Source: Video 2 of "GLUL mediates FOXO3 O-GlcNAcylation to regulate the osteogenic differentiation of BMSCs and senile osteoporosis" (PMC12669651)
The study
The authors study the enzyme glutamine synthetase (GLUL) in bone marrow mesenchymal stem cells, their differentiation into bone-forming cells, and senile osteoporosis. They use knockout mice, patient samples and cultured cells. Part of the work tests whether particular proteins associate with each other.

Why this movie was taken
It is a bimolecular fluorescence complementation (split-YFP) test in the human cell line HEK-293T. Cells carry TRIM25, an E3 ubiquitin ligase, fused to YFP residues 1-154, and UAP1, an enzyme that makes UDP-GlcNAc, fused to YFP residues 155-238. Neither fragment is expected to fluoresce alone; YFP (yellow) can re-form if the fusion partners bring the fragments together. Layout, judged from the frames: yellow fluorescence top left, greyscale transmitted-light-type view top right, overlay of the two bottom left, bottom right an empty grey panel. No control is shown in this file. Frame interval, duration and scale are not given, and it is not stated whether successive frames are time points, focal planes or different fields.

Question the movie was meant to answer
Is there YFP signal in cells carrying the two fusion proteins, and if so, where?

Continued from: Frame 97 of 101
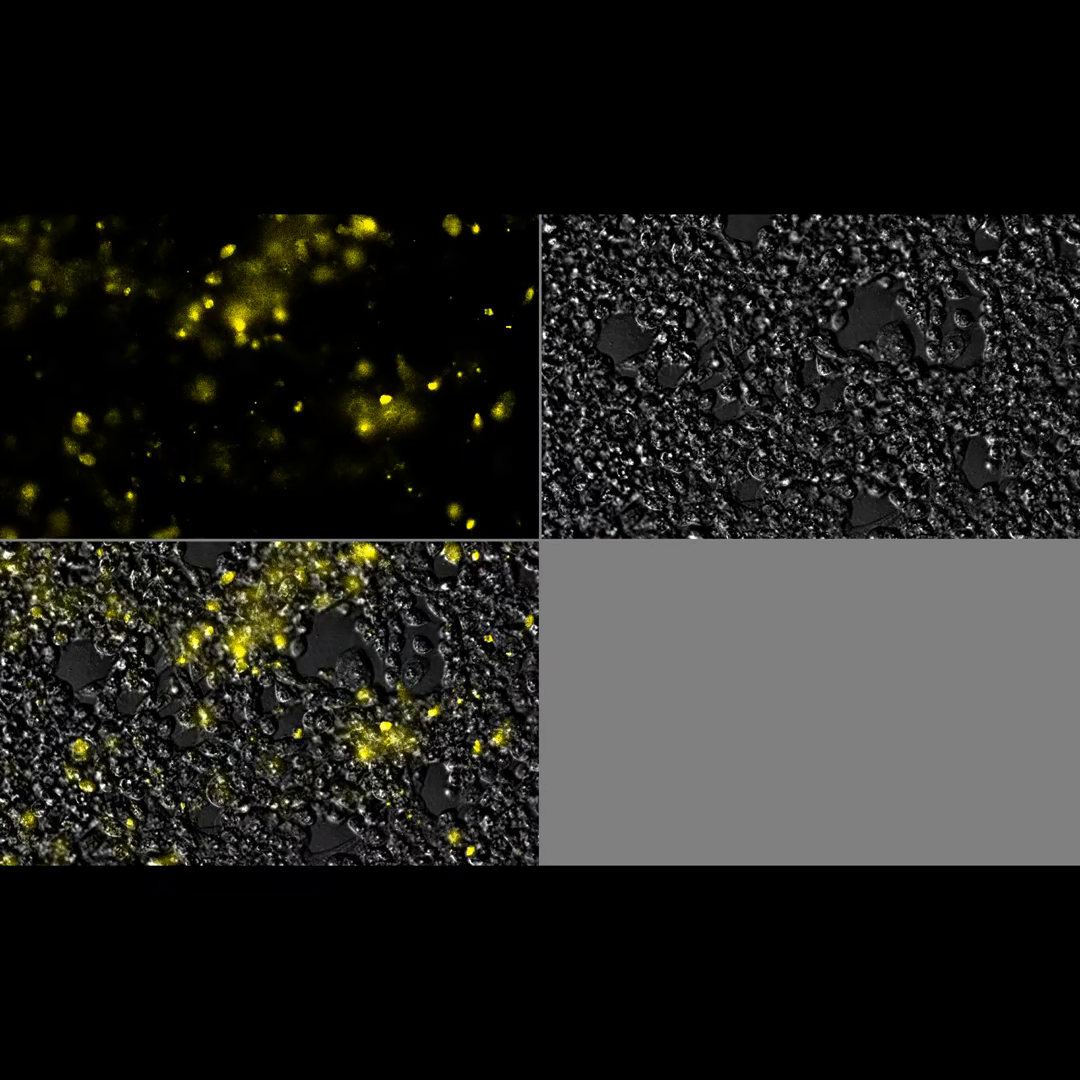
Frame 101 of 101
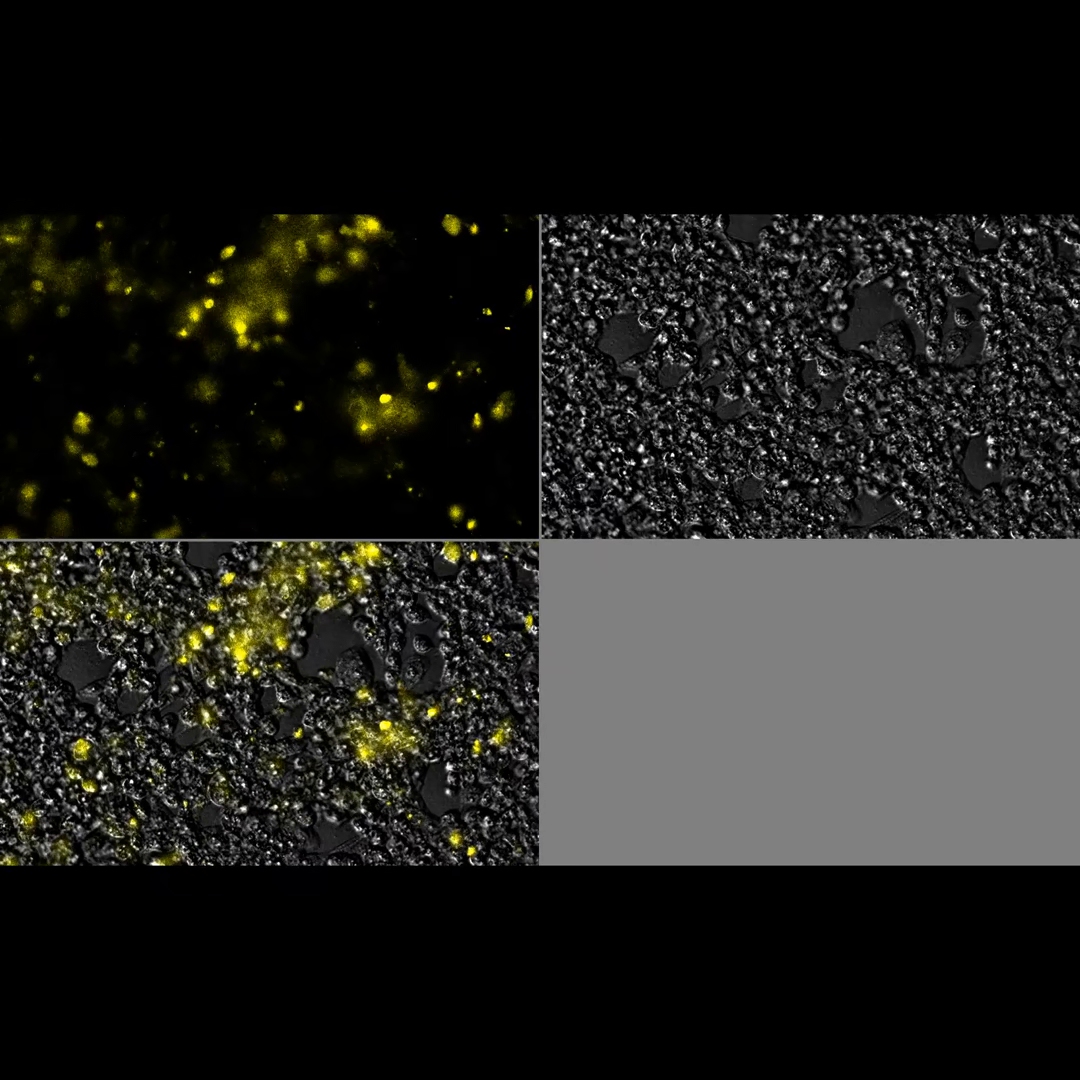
The HEK-293T cells end the movie as a living, mostly attached layer in which spreading and retraction nearly balance. Cells edge a little further into the lower gap, while the left and upper gaps keep their outlines and the granular cells in the upper gap stay attached, neither breaking up nor clearly respreading.

The YFP-channel signal changes little now: its total creeps up by about 5%, mainly in the upper-middle and upper-left hazes and the right-hand cluster, while faint patches near the centre dim slightly. A faint rounded outline persists in the right-hand haze, but its compartment remains unknown.

Across the movie, signal is present from the first frame but grows about threefold, and the clearly bright area spreads several-fold, chiefly after about frame 75 and in particular regions. Some of that growth arrives in field-wide steps that look like imaging changes. The rest is compatible with reassembled YFP building up, and so with TRIM25 and UAP1 coming close in some cells. Without a control, overexpression, chance fragment pairing, autofluorescence from stressed cells and cell piling remain possible.

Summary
TRIM25, an E3 ligase, and UAP1, which makes UDP-GlcNAc, each carry part of YFP. If they come close, the fragments can fold into a slowly maturing, usually long-lived fluorophore, so signal records accumulated encounters, not ubiquitination. Times are frame numbers, since the interval is unknown.

Scattered HEK-293T cells or patches already show signal at frame 1. The cells spread over bare areas, with two visible divisions (2–3 and 7–8), and seal their layer by about 16. One cell that had been round since at least 22 turns granular near 40 and fragments at 48, probably a death. Gaps reopen from about 44, are clear by 69, and persist to 101 while cells both retract and respread.

YFP-channel signal has three phases: a rise to about 13, a small fall and a plateau to about 75, then a more than twofold rise to 101. The late rise is regional, strongest in the upper middle, and also at the upper left, lower left and right-hand cluster. It includes a field-wide step at 91–92. Most cells remain dark.

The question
Partly. Signal is present in a minority of cells or patches throughout, and the area above a fixed brightness grows from about 2% of the field at the start to 4% near 75 and 11% at the end. About half of the final area was nearly dark at 75. This is compatible with TRIM25 and UAP1 coming close in cells. It is not proof of specific association: no fragment-only or non-binding mutant control is shown, and overexpression, chance reassembly and autofluorescence remain possible. Non-binding pairs can give signal in such assays (PMC3958255). The companion TRIM25–GLUL movie follows nearly the same time course, including the step at 91–92, so the timing is not specific to UAP1 and part of it is probably imaging.

Where within cells is not answered. The haze is unresolved, some specks coincide with refractile material (69), and no nuclear marker is present. A cytoplasmic location is expected from other work, not shown here.

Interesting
The layer seals, then reopens (16, 44, 69, 101). Crowded cells may generate tension that exceeds adhesion, or medium depletion, transfection or light may weaken attachment. I am confident of the gaps, unsure of the cause. Compare untransfected and unilluminated wells, refresh the medium, and inhibit myosin with blebbistatin.

From about 45 the cells look progressively rounder, more granular and higher in relief, before the late YFP rise begins; the TRIM25–GLUL culture does the same. This could be stress, crowding or thickening, and it could itself raise apparent signal. Yet well-exposed cells in the upper gap (88, 101) and the cell that fragments at 48 stay dark, so rounding or death alone does not make a cell bright. Confidence is moderate. Use viability and caspase dyes, with z-stacks and an untransfected well for autofluorescence.

The late gain is regional, while the intense compact source in the right-hand cluster keeps its size as the haze around it strengthens nearly threefold (69, 101). Daughters of transfected cells may stay together, reassembled YFP may accumulate locally, or cells may pile up. Confidence in the regional pattern is good, in its cause low. Track cells with a nuclear marker and a co-expressed red protein, measure the YFP/red ratio through z-stacks at fixed exposure, and compare interaction-deficient mutants.

